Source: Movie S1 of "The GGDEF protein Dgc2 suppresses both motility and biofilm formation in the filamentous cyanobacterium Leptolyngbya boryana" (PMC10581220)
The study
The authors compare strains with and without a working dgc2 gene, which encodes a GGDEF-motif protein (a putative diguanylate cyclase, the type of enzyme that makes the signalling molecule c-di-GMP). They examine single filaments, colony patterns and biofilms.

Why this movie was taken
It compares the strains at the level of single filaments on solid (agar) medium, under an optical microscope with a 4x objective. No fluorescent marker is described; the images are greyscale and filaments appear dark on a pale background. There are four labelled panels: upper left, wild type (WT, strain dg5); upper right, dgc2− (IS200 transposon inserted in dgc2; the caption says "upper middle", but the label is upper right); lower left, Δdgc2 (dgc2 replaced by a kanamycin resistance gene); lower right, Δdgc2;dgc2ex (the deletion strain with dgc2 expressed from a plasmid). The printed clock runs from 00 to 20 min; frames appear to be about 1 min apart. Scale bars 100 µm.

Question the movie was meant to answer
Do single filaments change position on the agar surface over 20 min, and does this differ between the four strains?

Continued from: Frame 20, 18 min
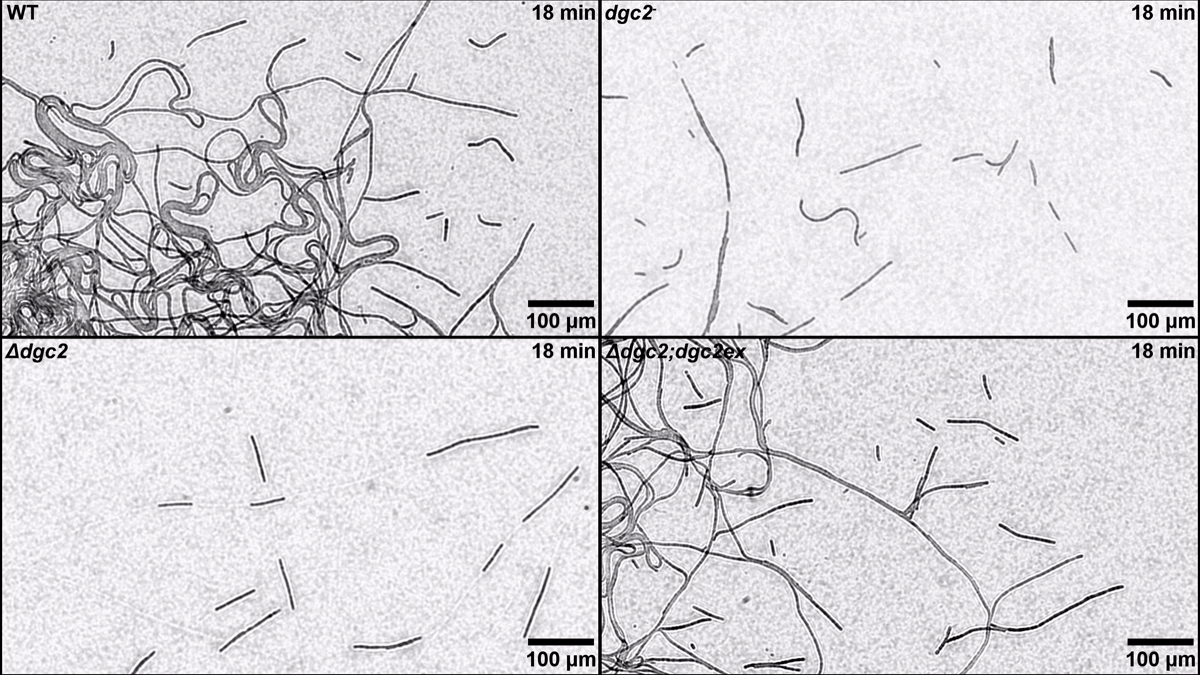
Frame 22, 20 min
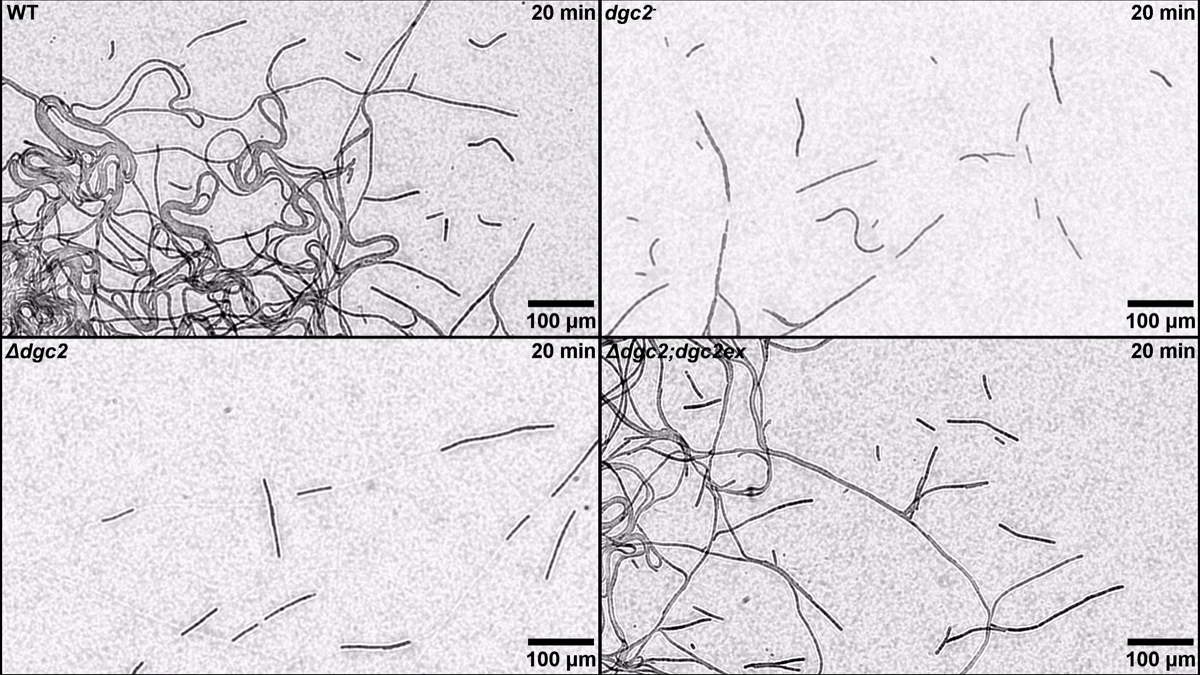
Filaments lacking *dgc2* are still gliding as the film ends. The two Δdgc2 filaments that met head-on keep separating at 0.6 to 0.7 µm/s. The one now travelling back along the other's faint line heads toward the longer former partner but is still more than 150 µm behind it when that partner almost stops, so contact did not cause the slowing.

The crosser has reversed and now closes head-on with the newcomer, which it had been leading. By 20 min they look like one filament about 120 µm long, less than their combined 150 µm or so, another overlap forming on a shared path. Elsewhere, one apparent filament opens into two as its leader outruns a shorter follower.

In dgc2−, filaments glide at up to about 0.9 µm/s while some stay put. Wild-type filaments have held position throughout. Complemented filaments have too, except the short piece, which slides a further 15 µm and ends near where it was when it first turned back.

Working *dgc2* therefore keeps nearly all filaments in place here, and losing it permits fast, reversible gliding with weak cohesion. Whether Dgc2 acts through c-di-GMP on pili or slime remains untested by this film.

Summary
Each *L. boryana* filament is a chain of cells that moves as one unit. With *dgc2* working, nearly all filaments stayed on the agar in bundles, folds and isolated pieces. Without it, many glided lengthwise at about 0.2 to 0.9 µm/s, too fast for growth. Their motors are probably type IV pili, with secreted polysaccharide as the surface they grip, by analogy with *Nostoc* hormogonia [PMC12288463].

Gliding was clear by 02 min. A short isolated Δdgc2 filament had reversed by 03 min and again by 05 min, so its motor works both ways. Between 05 and 11 min, partners that looked like single filaments slid apart, and one chain bent into a hairpin where it met another, then followed its head around it. From 14 to 18 min, two Δdgc2 filaments met head-on, overlapped and apparently passed. At 20 min, filaments in both dgc2-lacking strains were still gliding.

Lower c-di-GMP would fit this release, and in *Synechocystis* c-di-GMP represses some pilin genes [PMC12288463], but neither the signal nor the motor was seen here.

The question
Yes: filaments lacking *dgc2* change position within 20 min, and the strains differ clearly. By 20 min about 99% of the filament area in the wild type and in the complemented strain still lies within about 3 µm of where filaments lay at the start, against roughly a third in dgc2− and a quarter in Δdgc2. Neighbours head opposite ways, so drift cannot explain it. Some dgc2− filaments stay put. Wild-type tips creep out by only about 1.5 to 5 µm and curved bundles bow slightly, as growth would do. Complementation is nearly but not fully complete: one short piece glides about 15 µm, reverses for about 33 µm, rests, then returns, at no more than 0.15 µm/s, and a looped strand near the dense mass is drawn straight by about 12 min.

The movie answers the question clearly for these fields, but each strain has one field and filament density differs. In a companion movie with sparse filaments, wild-type ones stay in place and lengthen while several Δdgc2 ones travel, so crowding is unlikely to explain the difference. The mechanism stays open.

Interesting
First, Δdgc2 filaments reverse both alone and in contact. The short isolated one does so repeatedly. A long one retreats about 50 µm between 11 and 15 min, then advances about 80 µm by 20 min, with a small filament apparently lying along it. All the cells of a chain may switch polarity together. I am confident of the reversals, not of the coordination. Imaging tagged pilus regulators through reversals, and repeating in chemosensory mutants, would test it.

Second, gliders reuse paths and overlap without lasting attachment. Secreted slime could guide them, with weak cohesion letting partners separate. Overlap is fairly certain. In a companion India-ink movie a gliding Δdgc2 filament leaves an ink-stained strand behind it, which makes slime the likelier source of the faint lines here, though grooves are not excluded. Whether slime steers a follower is untested; smooth versus grooved agar, with ink, would help.

Third, some dgc2− filaments hold still while others glide, and one complemented piece glides while its neighbours hold. One dgc2− piece near the field edge appears longer at 11 and 16 min, then short again, probably because a glider ran along it. Motors may be off, those filaments may be stuck, or plasmid expression may vary between filaments. The mixture is clear; its cause is not. Longer tracking with viability and pilus labels, plus a c-di-GMP reporter, would help.

